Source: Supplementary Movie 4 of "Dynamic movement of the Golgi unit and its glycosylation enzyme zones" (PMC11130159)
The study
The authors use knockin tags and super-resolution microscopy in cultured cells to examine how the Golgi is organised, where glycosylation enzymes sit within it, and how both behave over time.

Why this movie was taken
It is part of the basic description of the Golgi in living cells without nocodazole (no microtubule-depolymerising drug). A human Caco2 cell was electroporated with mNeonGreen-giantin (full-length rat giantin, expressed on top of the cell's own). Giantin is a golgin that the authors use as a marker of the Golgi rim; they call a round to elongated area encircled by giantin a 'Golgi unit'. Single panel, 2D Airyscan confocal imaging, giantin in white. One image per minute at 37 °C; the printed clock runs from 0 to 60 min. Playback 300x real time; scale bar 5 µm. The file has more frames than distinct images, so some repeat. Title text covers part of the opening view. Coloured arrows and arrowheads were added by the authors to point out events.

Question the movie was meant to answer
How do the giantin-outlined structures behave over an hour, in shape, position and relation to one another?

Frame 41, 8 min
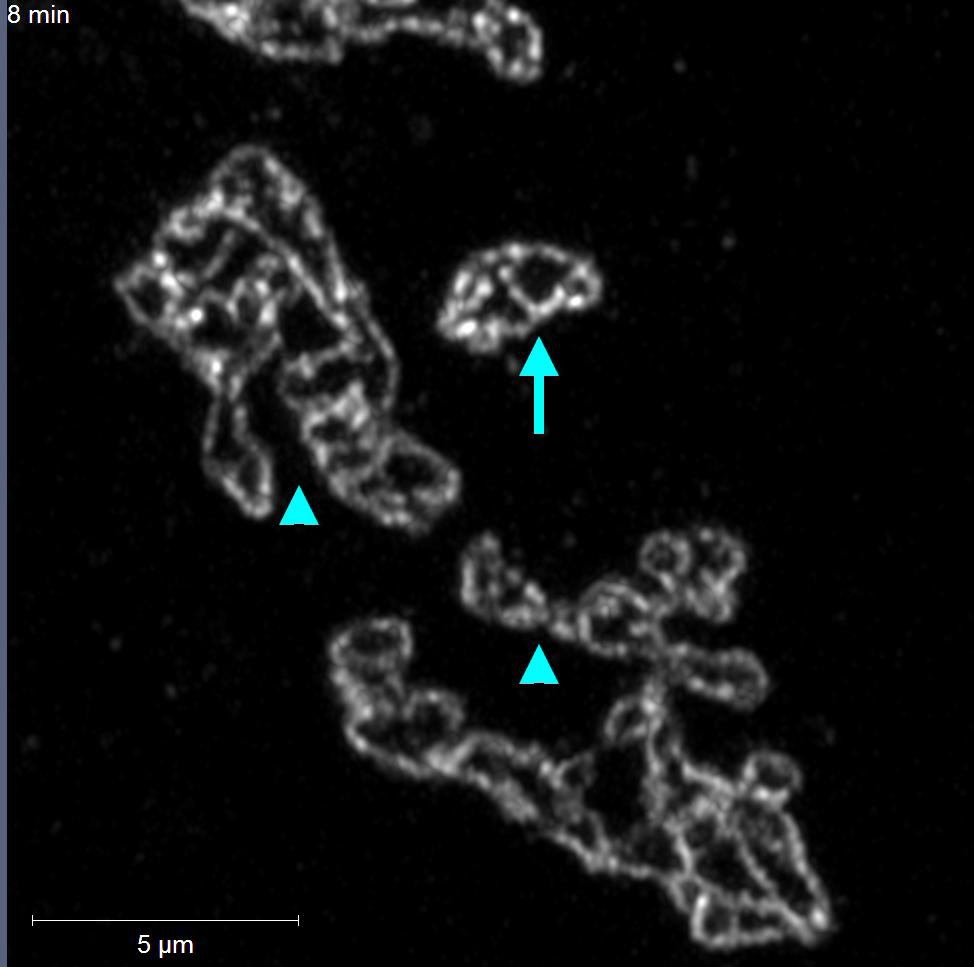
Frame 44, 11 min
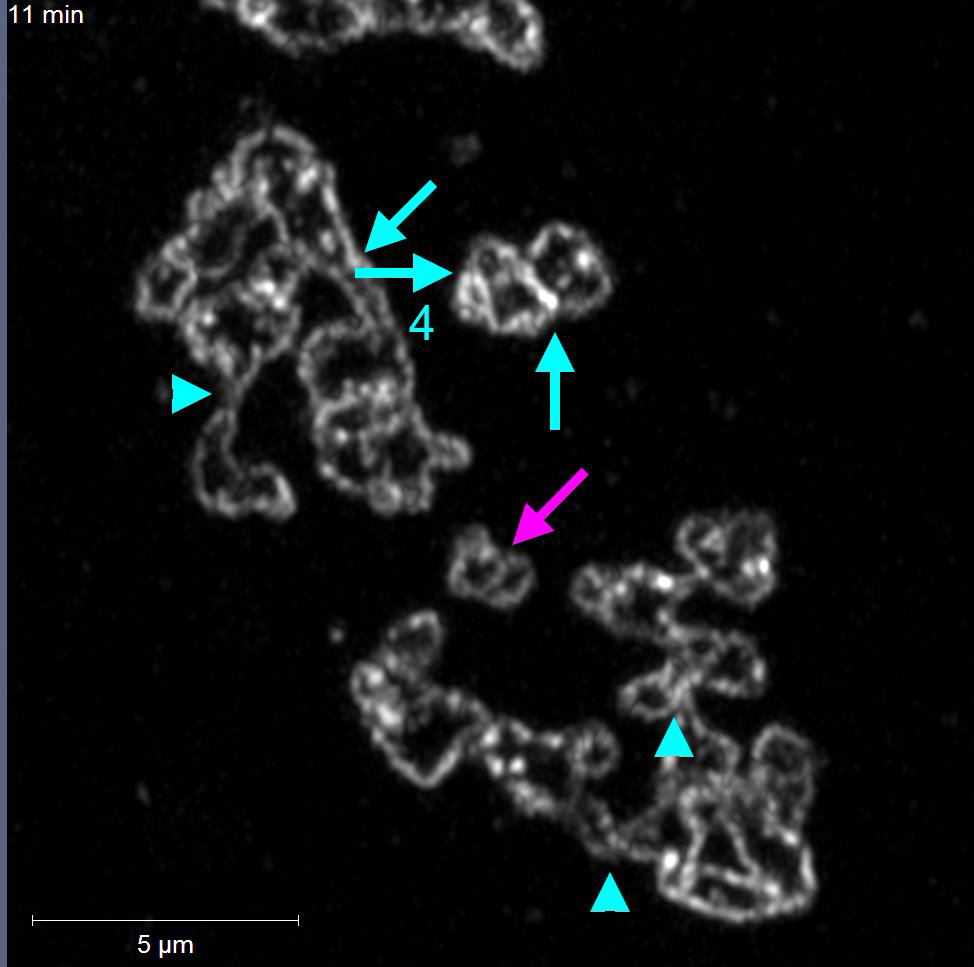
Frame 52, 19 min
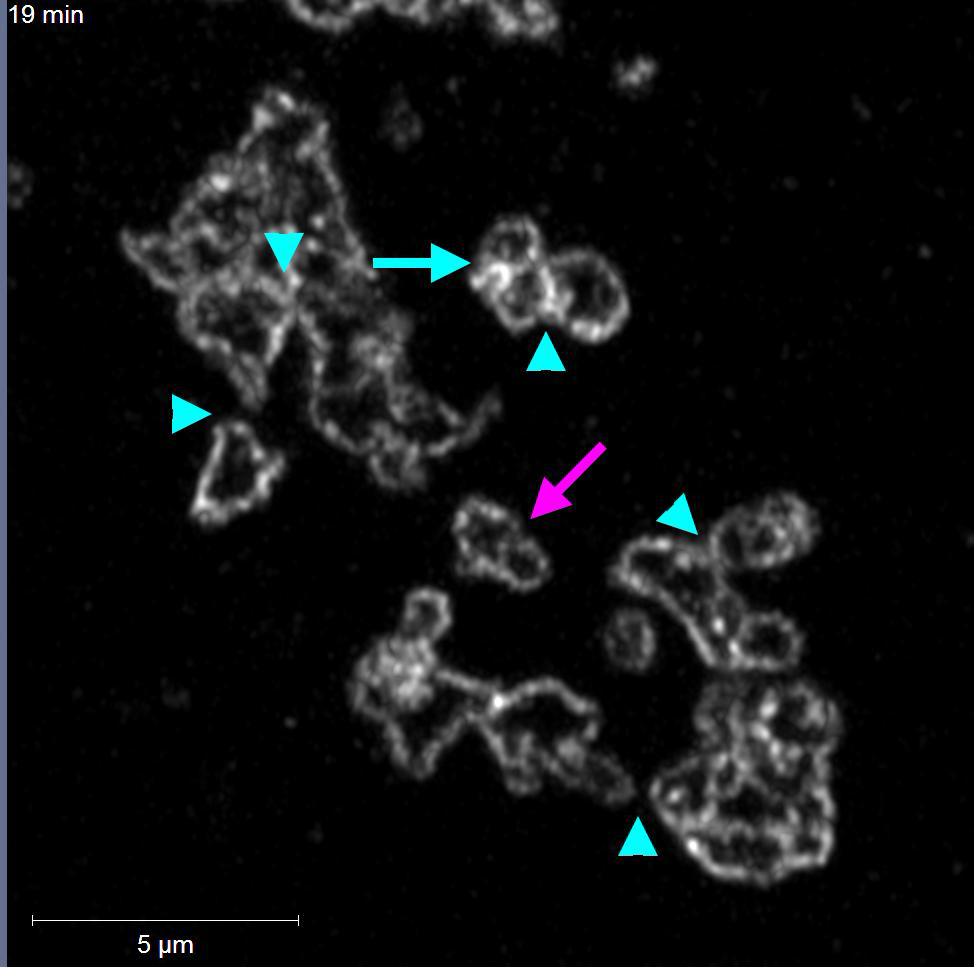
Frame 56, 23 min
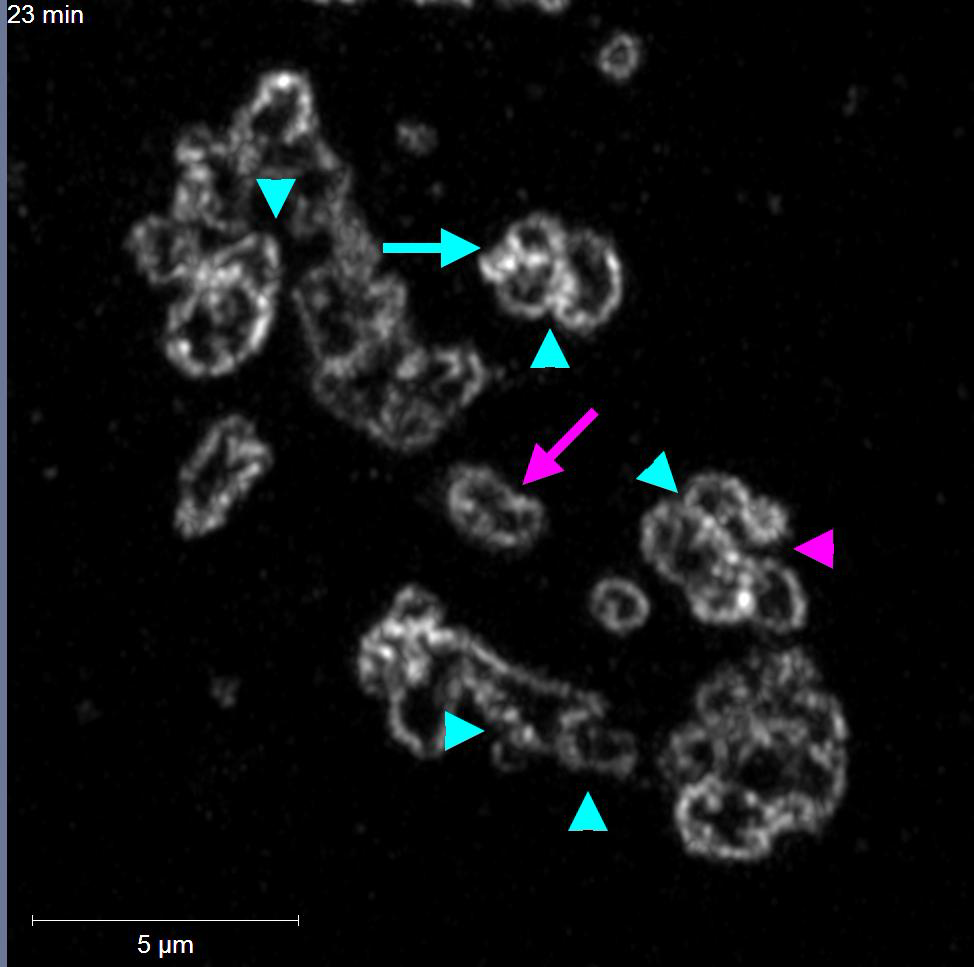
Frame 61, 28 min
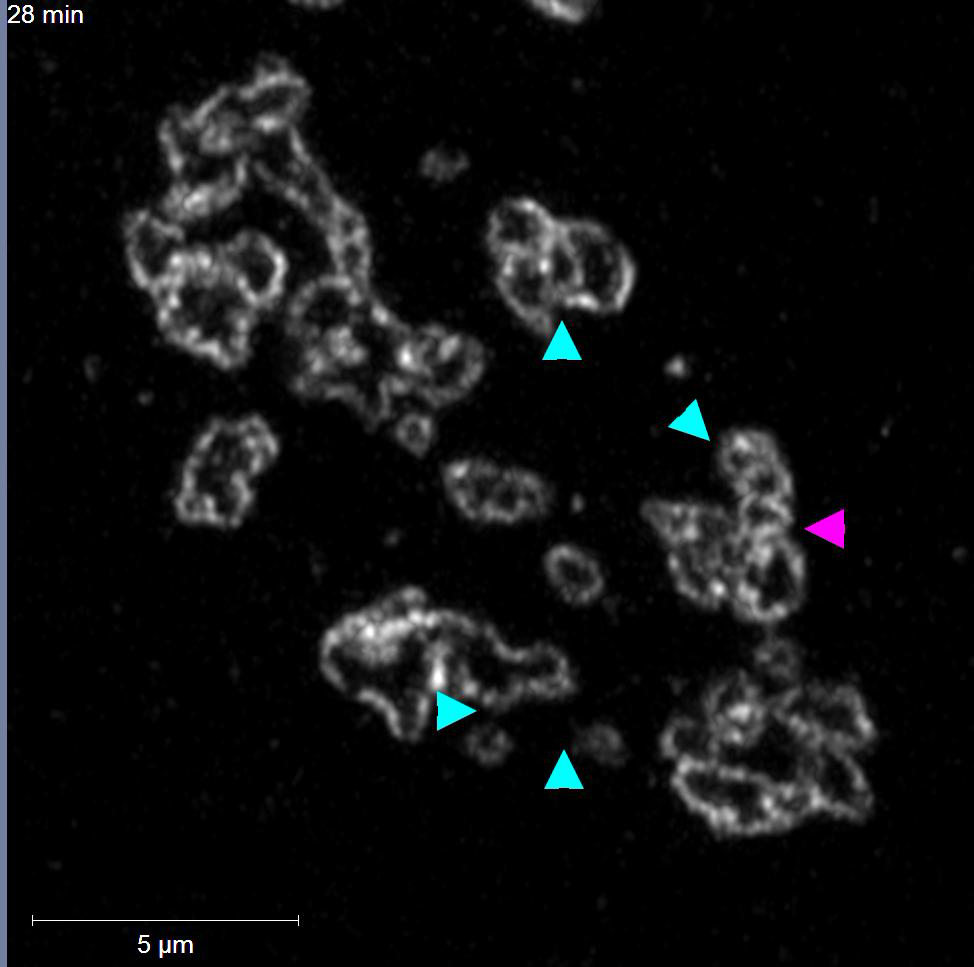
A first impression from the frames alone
A relay: a unit shed from the upper chain picks up a lobe born in the lower bridge, then returns to the upper network. The slender unit loses its link to the upper cluster at about 5 min and its other neighbour at about 9 min. It gains by 38 min the ring released at about 15 min from the bridge between the right-hand group and the lower cluster. At 59-60 min its leading end lies along the arch foot, which descends from the region it left, with the other lobe still trailing. Such serial hand-offs could carry membrane or enzymes between Golgi regions with no direct connection, giving slow long-range mixing without a continuous ribbon. The sequence of contacts is visible. Transfer of contents is inference, because giantin lines persist at the junctions.

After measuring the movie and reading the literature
A Golgi piece leaves, pairs up, comes back
In one cell filmed for an hour, a small piece of the Golgi breaks away from its neighbours, touches and mostly stays with a second piece from another region, and ends beside the region it came from, but the movie cannot show whether anything passes between them.

Three things cannot be tested here: whether contents move (no content marker), whether the chain is chance (one chain, no null model), and whether the last contact is real in depth (one plane).

What can be tested is the order of events, and it holds for this one unit in this one cell. The slender unit parts from the upper cluster at 5 min and from the right-hand group at 9 min. A ring, formed as a side lobe of the bridge between the right-hand group and the lower cluster, is free at 15 min. Neither is confused with another object: the next candidate is always at least 3.4 times farther away. Ring and unit show no link in this plane in 7 of 7 frames measured up to 35 min. A stalk appears at 36 min.

The join is not steady. The two look apart at 37 min and split again at 46 min, and two lobes remain to the end. This speaks against lasting fusion. At 58 min the leading lobe stretches toward the foot of the upper arch but a 0.22 µm gap remains. It touches the foot in projection at 59 and 60 min, at under a third of the seed brightness, while the image also brightens. The foot descends from the side of the cluster the unit left.

The paper gives part of the meaning. After bleaching, XYLT2 returns quickly to clustered units and hardly to isolated ones; GALNT6 and giantin return slowly. A unit in contact could exchange some enzymes. Carrying them to another cluster is untested.

Among 5 other movies opened, 1 shows a traced change of partner: in the knock-in Movie 7, the tip of a free unit joins another group and loses its old partner within about four minutes. No other movie shows the full chain. Movies 6, 8 and 15 were seen only as sheets, Movie 9 not at all.

Attachment and detachment are the paper's own findings, and its arrows mark the early links. Only the final approach is unmarked and uncommented. A review already describes transient links and lateral enzyme mobility.

The best reading is ordinary events in a crowded field, about 75%, since neighbours are mostly less than 1 µm away. A directed carrier is about 10%. What remains is one traced chain and a testable idea: follow photoconverted XYLT2 in a departing unit, in 3D.

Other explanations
(a) A directed carrier moving contents between regions. For: partner order and the stretched, fast final approach; XYLT2 exchanges on contact in the paper. Against: 1 chain, no content marker, lobes stay distinct, the join flickers at 37 and 46 min. About 10%.
(b) Final contact is only overlap in projection. For: one plane, 2 frames, distinct tip, weak bottleneck, late brightness scaling. Against: bottleneck rises over three frames and the lobe stretches toward the foot. About 40%, last link only.
(c) Out-of-plane tubules, so the units were never apart. For: one plane, and the paper reports tubules between units in 3D. Against: ring-slender bottleneck 0-6 in 7 of 7 frames, which tests this plane only. About 20%.
(d) Effect of over-expressed giantin. Against: one partner change in the knock-in Movie 7; the whole chain was not seen there. About 10%.
(e) Lost identity. Against: candidate ratio at least 3.4. For: in earlier fixed-threshold tracking, overlap fell to 0.26. About 4%.
These can be true together.

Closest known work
Nearest, opened: PMC11130159 (the source). Same: units that detach, attach, separate and fuse, and XYLT2 exchange between units in contact. Left as new: following one unit from first partner, to second, to the side it left; and the untested idea that free units carry enzymes between clusters.
PMC6713163 (opened, passages): review of stacks joined by stable or transient tubular links, with lateral enzyme mobility attributed to Puthenveedu 2006. Same purpose; the passages I read trace no travelling unit.
PMC6732663 (opened, passages): giantin loss raises the ManII-GFP diffusion rate 2.3-fold in HeLa. Same question of exchange; the giantin effect points the other way from the source, which weakens any general claim about contact and exchange.
Abstracts only in search: PMC3397496 (kiss-and-run within the Golgi), PMC9263219 (balance of tubule formation and cleavage). Puthenveedu 2006 not opened.

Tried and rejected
Overlap tracking at a fixed threshold: overlaps fell to 0.26 and the unit merged into the large cluster at 59 min; replaced by nearest-neighbour tracking with a rival-distance check. Merge and split counts depend on threshold (25/36, 47/60, 199/211 at 30, 40, 55), so they are not a rate and no contact graph is claimed. Neck width is rough, and invalid at 37 and 46 min, where the ring is cut off. Summed intensity was not used as a mass balance (focus and brightness change). A registration script returned nothing. Movie 15 at low magnification may show a bleached unit regaining XYLT2 spots near a bright cluster and later sitting apart; unmeasured, so given no weight.
Corrected since the first version: contact is not steady from 38 min (it opens at 46 min); the unit is not 3 µm from its neighbours (that was centre distance; edge gaps are mostly below 1 µm); the repeat count is 1, not 2. No new measurement was made for this version because the call budget was used.

